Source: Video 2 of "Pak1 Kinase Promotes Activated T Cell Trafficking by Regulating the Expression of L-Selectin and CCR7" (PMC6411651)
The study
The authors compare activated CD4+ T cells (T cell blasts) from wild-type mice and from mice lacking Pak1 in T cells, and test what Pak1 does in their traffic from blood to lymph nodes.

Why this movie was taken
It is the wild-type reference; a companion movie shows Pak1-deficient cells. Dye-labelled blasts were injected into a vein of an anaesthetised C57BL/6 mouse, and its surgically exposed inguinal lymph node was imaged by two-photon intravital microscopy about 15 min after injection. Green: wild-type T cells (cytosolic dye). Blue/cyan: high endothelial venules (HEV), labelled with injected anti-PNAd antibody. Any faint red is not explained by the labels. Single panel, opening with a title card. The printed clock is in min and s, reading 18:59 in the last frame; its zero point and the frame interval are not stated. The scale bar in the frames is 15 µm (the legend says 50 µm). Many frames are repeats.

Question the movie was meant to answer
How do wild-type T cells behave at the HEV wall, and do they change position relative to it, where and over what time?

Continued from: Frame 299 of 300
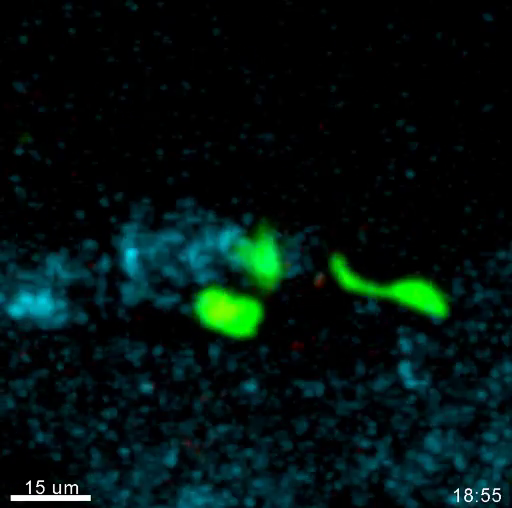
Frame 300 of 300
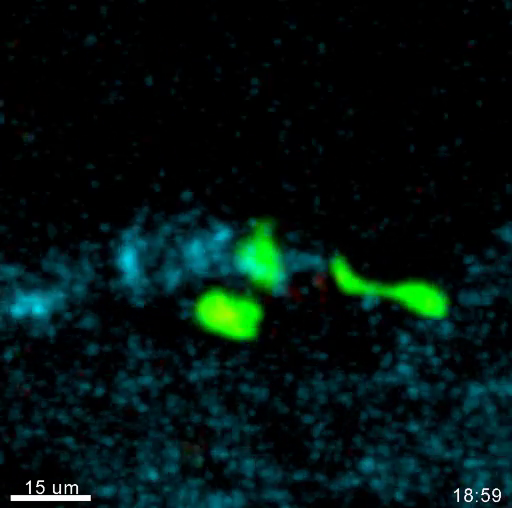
The three T cells end at three different stages at the HEV wall, and none changes stage in these last 4 s. The second cell's body and outward tip are sharper, its inward tail is still absent, and PNAd overlies its flank and touches its inner end. The dimming at 18:55 was therefore probably a brief blur, and the tail's loss looks more like real retraction. This supports entry into the endothelium just under four minutes after the cell appeared, but not exit.

The third cell, held for three minutes, remains blunt and outside the band. The first keeps its rear beside faint PNAd at the arch's end while its front rounds and its neck thins slightly, so it has not clearly let go.

Together, these wild-type cells appear to arrest within seconds, then probe or crawl for minutes. The one probable crossing began about five minutes after arrival and took roughly 1.5 minutes, similar to the 1.5 ± 0.9 min measured for T cells crossing HEV endothelium in other work (PMC9715433). That cell then lingered at the wall. Its outside position is unproven, because flowing cells passed right beside it at 15:01; Pak1's role needs the companion movie.

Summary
The HEV captures blood-borne T cells and lets some through its wall. From other work, L-selectin gripping PNAd, chemokine signalling and LFA-1 drive capture, and actin and myosin drive crawling and passage; only the cells and PNAd are labelled here. One T cell was held under the PNAd arch from 8:01. A burst seen at 8:26 was gone by 8:30, probably in flow, but that cell stayed. It probed the wall until about 11:26, withdrew, then crawled about 7 µm along the probable inner face by 12:38. It probably crossed between 12:38 and 14:15, drawing in its rear after its front. It then crept along the far side of the PNAd and stretched away, its rear still near PNAd at 18:59. At 15:01 a fast stream of dyed profiles passed beside it, from outside the arch to the lumen, and left a second cell there. That cell polarised with an outward lobe (16:31), and its inward tail disappeared by 18:30, leaving it apparently within the wall. A third, present by 15:59, stayed held and kept changing shape without entering.

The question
The movie answers partly. Wild-type blasts hold at the wall, reshape, crawl and change position relative to it. The best crossing is the first cell's: on the presumed lumen side at 12:38 (frame 194), spanning the PNAd band at 13:35 (210), and compact on the far side by 14:15 (221), with PNAd beneath it at 15:41 (245). That is about six minutes after arrival, if it is the same cell. The second cell goes from the lumen side (245, 270) to within the PNAd band (299–300) in just under four minutes, without a visible exit. The main doubt is the stream at 15:01 (234): a feeding vessel seems to join or overlap the venule where the first cell lay, so "outside" could be that vessel's mouth. Patchy PNAd and unseen depth add to this. One probable crossing gives no rate and cannot show Pak1's role.

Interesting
1. The second cell entered the wall close to where the first crossed, within a few micrometres after allowing for drift, beside a PNAd-positive stalk that was already there before either cell arrived. A standing feature of the wall, such as an endothelial fold or a branch point, may mark an exit site. T cells are known to favour hot spots when crossing HEV endothelium (PMC9715433). Low confidence, from two cells. Test: map many crossings in three dimensions with endothelial junctions, basement membrane and lumen labelled, against randomly placed sites and branch points.

2. The first cell withdrew an outward probe, then crawled before crossing elsewhere, which suggests it was searching for a permissive site. Moderate confidence in the sequence, low in the purpose. Test: image actin and junctions while blocking LFA-1 after arrest, and compare probes and crawling distance.

3. After probably crossing, the first cell stayed near the wall for over four minutes, its rear lingering by PNAd as its body stretched. If it is outside, this is not unusual: T cells dwelt about 21 ± 18 min between endothelium and reticular sheath in wild-type mice in other work (PMC9715433). Slow release of rear adhesions, or a position still in a vessel, are alternatives. Moderate confidence in the lingering, low in the cause. Test: label the lumen, basement membrane and reticular cells, and measure release after myosin inhibition in the T cells.

